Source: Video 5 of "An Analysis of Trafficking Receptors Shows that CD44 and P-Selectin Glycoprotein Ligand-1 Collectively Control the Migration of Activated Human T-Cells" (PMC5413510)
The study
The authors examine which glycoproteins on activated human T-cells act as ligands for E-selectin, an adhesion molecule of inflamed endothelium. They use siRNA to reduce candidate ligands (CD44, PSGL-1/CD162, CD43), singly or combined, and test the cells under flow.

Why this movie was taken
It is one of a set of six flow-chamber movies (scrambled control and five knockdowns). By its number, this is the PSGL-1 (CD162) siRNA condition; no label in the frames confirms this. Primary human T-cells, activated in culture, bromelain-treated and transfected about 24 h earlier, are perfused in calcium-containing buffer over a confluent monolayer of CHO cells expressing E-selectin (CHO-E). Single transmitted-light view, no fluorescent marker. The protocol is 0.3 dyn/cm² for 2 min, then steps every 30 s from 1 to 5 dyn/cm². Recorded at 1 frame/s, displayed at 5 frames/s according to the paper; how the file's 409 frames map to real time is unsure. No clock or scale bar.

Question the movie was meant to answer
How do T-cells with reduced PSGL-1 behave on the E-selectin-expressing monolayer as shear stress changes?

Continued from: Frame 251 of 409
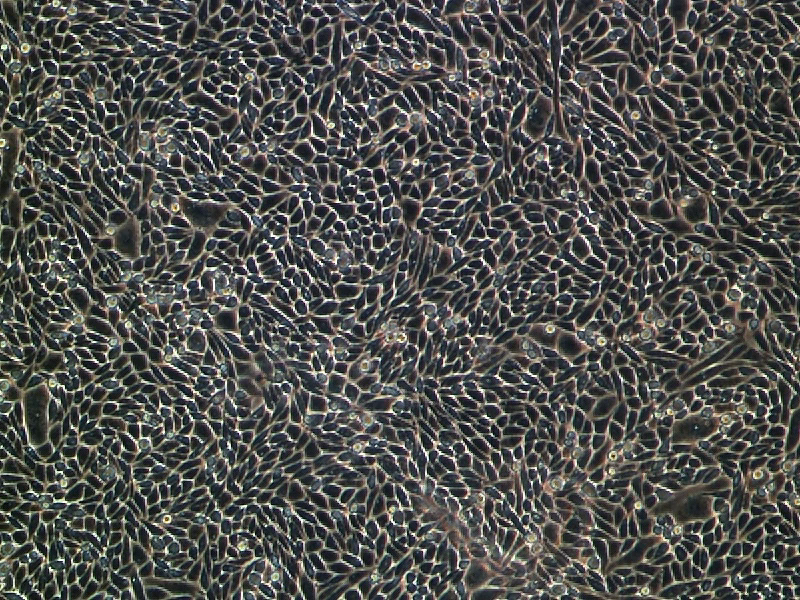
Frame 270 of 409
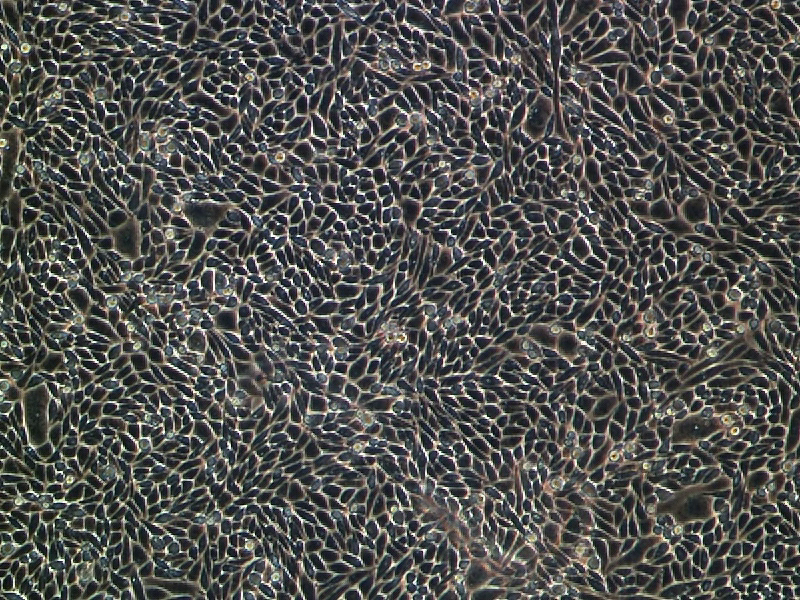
Individual T-cells keep rolling on E-selectin with little change in speed, although drag has probably been at the 3 dyn/cm² level since about frame 246. The best evidence is a T-cell upstream of the paired dark CHO-E cells: it rolls fairly evenly for about three diameters throughout, as if many short-lived bonds share its load. Another, first distinct at frame 257 beside a cluster of round bodies, moves about two diameters by frame 264, then nearly stops, probably as its bond number rises.

Flat CHO-E cells do not all act alike. The T-cell on the paired dark cells is gone by frame 254, yet one on the flat cell downstream of the monolayer's centre creeps less than a diameter. So the suspected tendency to slip off flat cells is not a rule. Another T-cell joins those at a flat cell far downstream by frame 267, so capture continues.

Unbound cells still pass as faint bands across the field, and fewer T-cells are bound than just before the first step. With steady rolling in those that remain, higher drag seems to remove the weakly held cells and leave the better-bonded ones.

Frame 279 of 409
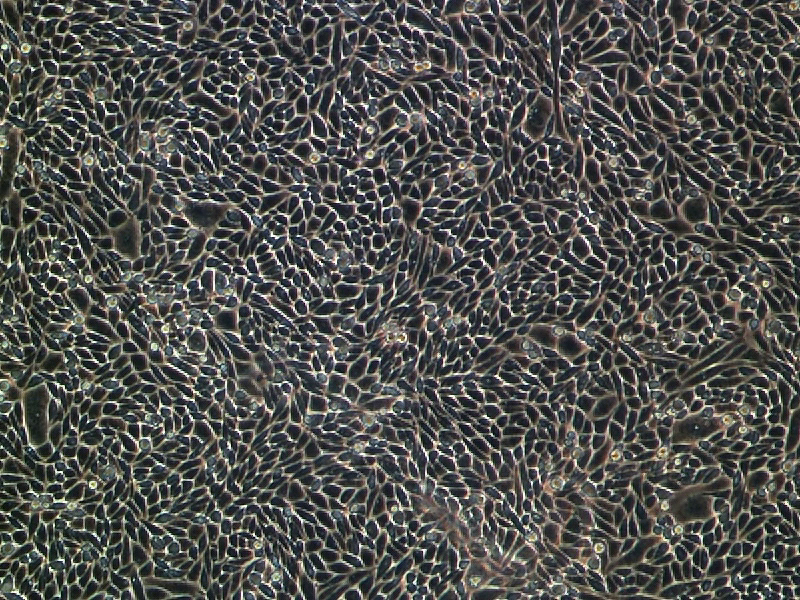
More of the T-cells are now rolling together on E-selectin, and their speeds look more alike than before. Cells in widely separated parts of the monolayer, including one below an upstream flat CHO-E cell, each advance about two diameters over this interval. That one moves fairly evenly, as though ruptures behind it are balanced by new bonds ahead.

Local tether failure still shows: a T-cell upstream of the small dark CHO-E cell creeps until about frame 275, then moves faster, totalling about three diameters. New bright cells appear just downstream of it, while some on the downstream side leave their sites.

Widespread movement would fit another rise in drag. Since the flow has quickened about every 30 frames, a step to 4 dyn/cm² would be due near frame 272, although unbound cells now pass too faintly to confirm it. I see no single moment when all cells quicken, so the link remains probable. There is no mass release. If PSGL-1 is reduced, the remaining ligands still form bonds fast enough to keep most of the cells I can follow rolling.

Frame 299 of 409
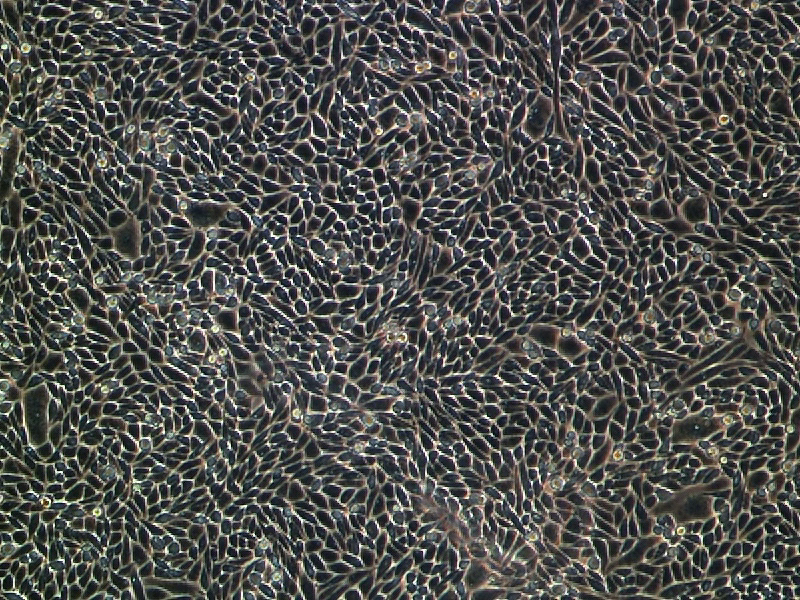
The T-cells' speeds on E-selectin diverge again, so any shared quickening near frame 272 did not last in every cell. A T-cell just upstream of the centre appears to move about four diameters by frame 282, then brakes behind another and rolls slowly with it, as expected when a few bonds fail and new ones catch. Its neighbour to one side creeps less than a diameter throughout. Far downstream, one T-cell rolls fairly evenly for about six diameters from frame 279 to 292, then is lost from view.

Capture also continues. A T-cell found at the edge of an upstream flat CHO-E cell by frame 289 holds there through frame 299. Farther on, a T-cell held from about frame 289 has a second beside it by frame 296, and both then creep together.

Several bright cells downstream have left, but there is no mass release. By the spacing of the earlier flow changes this is probably the 4 dyn/cm² period, and unbound cells still cross the field as faint bands. Slow creep at that drag implies many bonds per cell. If PSGL-1 is reduced, the remaining ligands still support new holds as well as rolling.

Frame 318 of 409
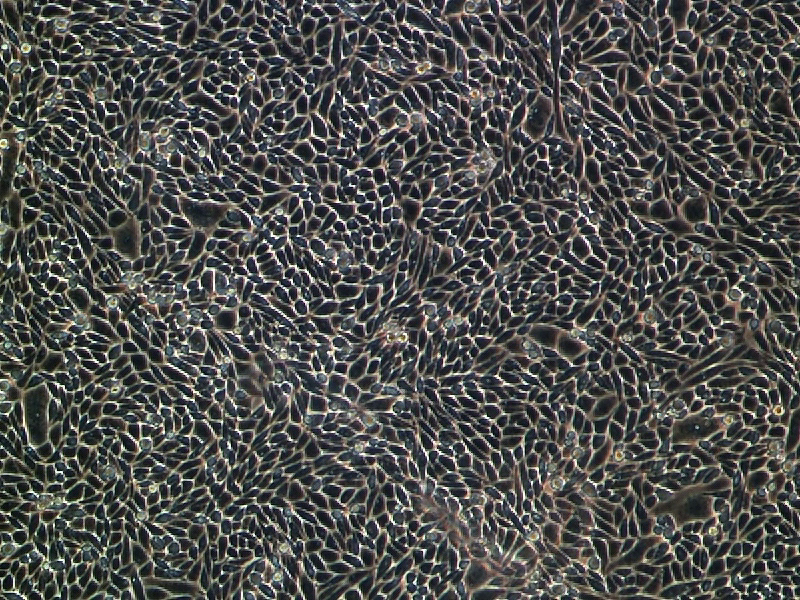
The balance on E-selectin now tips toward faster rolling, as expected if drag starts to outrun bond replacement. The T-cell held at the edge of an upstream flat CHO-E cell starts slowly, picks up speed over frames 302 to 312 and ends about nine diameters downstream, beyond the flat cell. A pair that had been creeping together (probably the one noted earlier) separates: the leader rolls evenly for about six diameters while its neighbour manages one or two, so uneven ligand or bond number still matters.

Far downstream, a T-cell held at another flat cell creeps after frame 305, then slips, covering about three diameters in all. A few others hardly move, and new rollers still appear, so binding has not failed.

Bright cells are at most slightly fewer than at frame 299. The timing fits a fifth step, to 5 dyn/cm², due near frame 302 if the 30-frame spacing holds. Unbound cells can no longer be made out, so this step cannot be read from the flow itself, and the staggered starts show each cell yielding at its own load. If PSGL-1 is reduced, the remaining ligands still sustain fast rolling, but whether they hold fewer cells needs the control.

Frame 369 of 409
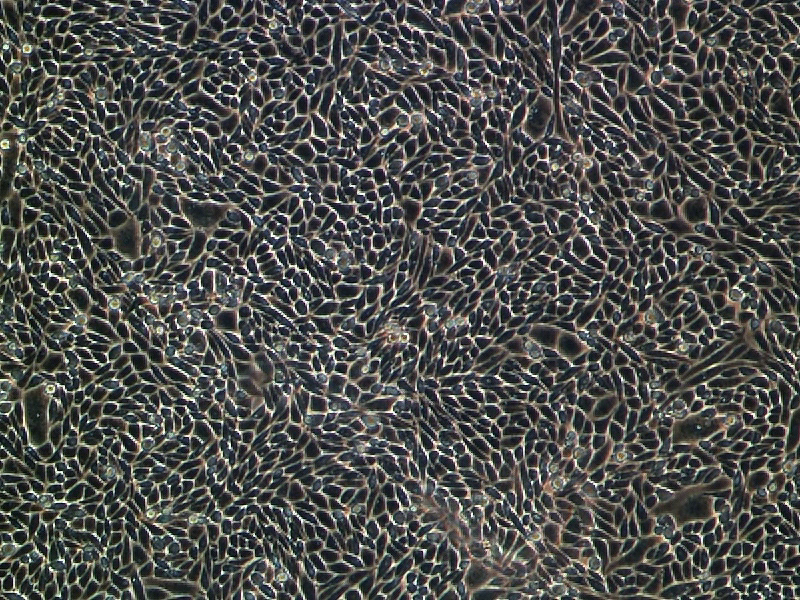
The T-cells now roll farther and more evenly on E-selectin than they did earlier, as expected if drag has risen and bond replacement still keeps pace. One entering upstream starts slowly, then from about frame 335 covers roughly three diameters every eight or nine frames, a dozen or so in all. It crosses a large flat CHO-E cell without a lurch, further evidence that flat cells do not always break tethers. Another rolls more slowly but very steadily past the edge of a second flat cell.

Weak tethers still fail: a T-cell held to about frame 335 appears to slip roughly four diameters by frame 352, then slows. Yet a bright cell far downstream keeps its place throughout, and by frame 361 three bright cells roll as a loose group toward the paired dark cells.

Counting 30 frames per step from the flow changes near frames 182, 212 and 246, this is probably at 5 dyn/cm² from the start, and past the end of the stated protocol by about frame 332; the setting after that is unknown. Rollers move about three times faster than during capture although the stated shear has risen some seventeen-fold, so bond turnover absorbs much of the load. If PSGL-1 is reduced, the remaining ligands probably resist it in part of the population.

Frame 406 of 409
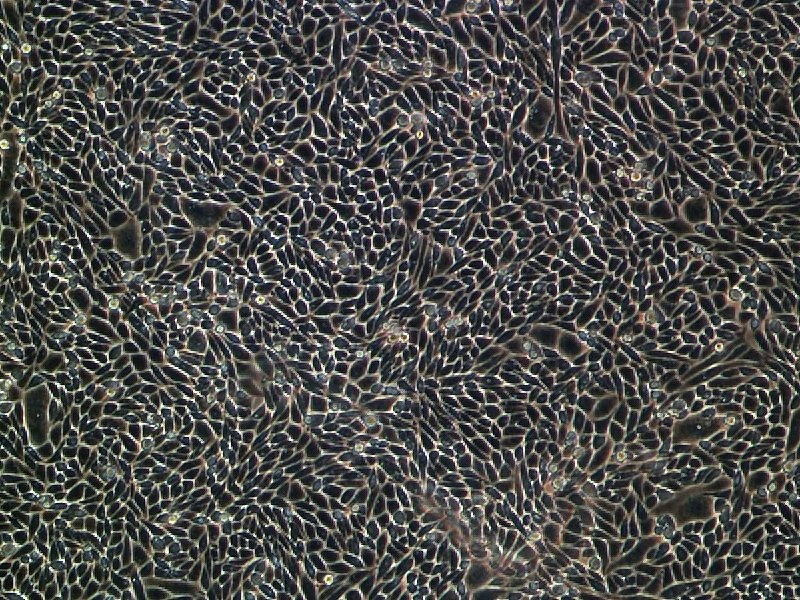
The T-cells' rolling ends together, so the driving force dropped rather than each cell gaining bonds. Up to about frame 391 they still roll: one leaving the upstream flat CHO-E cell covers about six diameters by frame 387, and another passing a second flat cell about seven. From frame 393 these and other bright T-cells across the monolayer are at rest, and their places are unchanged through frame 406. Integrin arrest or patchy E-selectin would stop cells one at a time.

Unbound cells show what happened to the flow. None could be made out just before, but from frame 392 they reappear as blur trails, which shrink to compact spots by about frame 397. One crosses roughly 30 diameters between frames 395 and 396, and another only 12 or so between frames 405 and 406. The pump was probably stopped or cut back sharply at about frame 391, and the fluid coasted down. The cells stay where they were instead of drifting with it, so enough bonds remain to hold them against this weak flow.

Well over a dozen bright T-cells remain. If PSGL-1 is reduced, other ligands or residual PSGL-1 kept some rolling until the flow fell, probably at the highest shear; the control must show how much was lost.

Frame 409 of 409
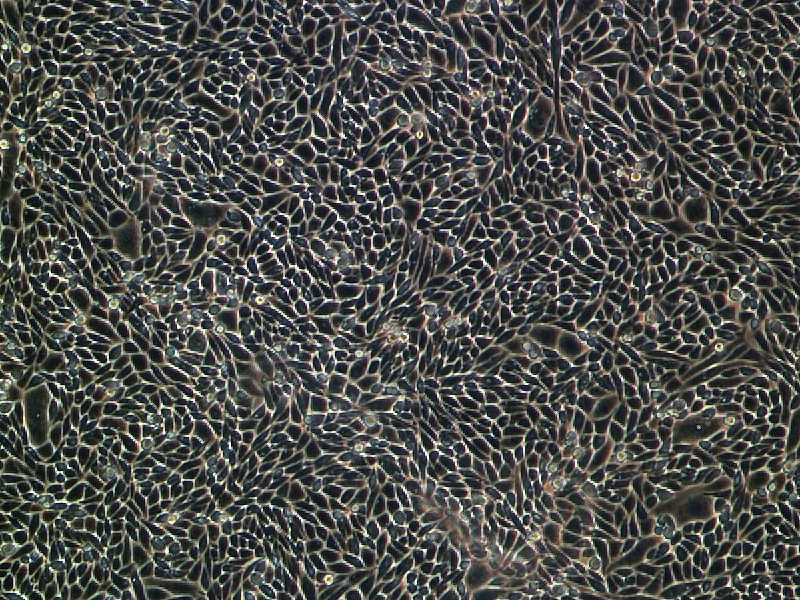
The T-cells stay at rest on the E-selectin carpet: the bright cells beside the downstream flat CHO-E cells, and those upstream, keep the same neighbours throughout. Unbound cells still drift past them: one leaves the field after frame 407, and another near the upstream edge at frame 408 is about eleven diameters downstream at frame 409. The fluid therefore still flows, far more slowly than before, so the pump-stop reading is better put as a sharp fall in flow that is still dying away. With so little drag, selectin bonds can keep breaking and reforming without moving a cell, so this stillness does not show firm adhesion.

Over the whole movie, T-cells were captured, rolled unevenly, and later rolled faster without mass release as the flow was raised. If PSGL-1 was reduced, CD43, CD44 or residual PSGL-1 probably sustained this. The movie alone cannot show how much PSGL-1 contributes; that needs counts and speeds against the scrambled control.

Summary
E-selectin on the CHO-E carpet captures flowing T-cells through sialyl-Lewis-X-type sugars. Because these bonds form and break quickly, a captured cell rolls while new bonds ahead replace those pulled off behind. From about frame 5 to 60 no T-cells are in the stream. They sweep in at frames 61 to 62, the first are held by about frame 66, and a couple of dozen are bound by frame 93. Bound cells level off at roughly fifty around frames 140 to 180, creeping, holding and slipping out of step. Unbound cells reveal the flow: their blur trails lengthen near frames 182 to 187, 210 to 216 and 243 to 249, as expected for 30 s shear steps at one frame per second. Bound cells fall by about a quarter to a third by frame 279, and the rollers get faster, most clearly after frame 302. At about frame 391 the flow falls sharply and all rolling stops by frame 393; unbound cells still drift slowly at frame 409, past bound cells that stay put.

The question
If these are PSGL-1-reduced cells, they are captured and roll slowly at about 0.3 dyn/cm² (frames 61 to 182). They then keep rolling through what are probably 1 (182 to 212), 2 (212 to 246) and 3 dyn/cm² (246 to about 272), and, by extrapolation, 4 and 5 (from about 272 and 302). Flow continues to about frame 391, beyond the stated protocol, at an unknown setting. The moving cells' median speed rises about threefold, from roughly 0.05 to 0.15 cell diameters per frame, while the stated shear rises some seventeen-fold, so bond turnover absorbs much of the load; the spread is wide and single steps overlap. There is gradual loss but no mass release. CD43, CD44 or residual PSGL-1 probably supports this, but the movie cannot say which. The trails show when flow changed, not the exact shear. Whether PSGL-1 loss reduces capture or speeds rolling needs counts and velocities against the scrambled control, with knockdown measured.

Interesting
First, single T-cells switch between holding, steady rolling and slipping even at constant flow, clearest at frames 125 to 164. I am fairly sure of the switching. Its cause could be small bond numbers or ligand clustered on the T-cell; faster imaging with labelled ligands, at fixed shear and varied E-selectin density, would test this.

Second, T-cells sometimes gather in rows or beside held cells (frames 153, 215), one row was lost from its upstream end inward by frame 159, and three cells later travel as a loose group (from about frame 361). Held cells might catch others or shelter them from drag. Confidence is low, since chance or shared sticky sites would look similar. Mapping arrivals against chance, with and without L-selectin blockade, would help.

Third, one T-cell slipped off a large flat CHO-E cell in a single frame and was held just beyond (frames 218 to 219), but another rolled off one continuously (246 to 251) and a third crossed one smoothly (after frame 335). Sparse E-selectin or surface relief could matter in the first case. Confidence is low; E-selectin staining and height mapping alongside tracking would separate them.

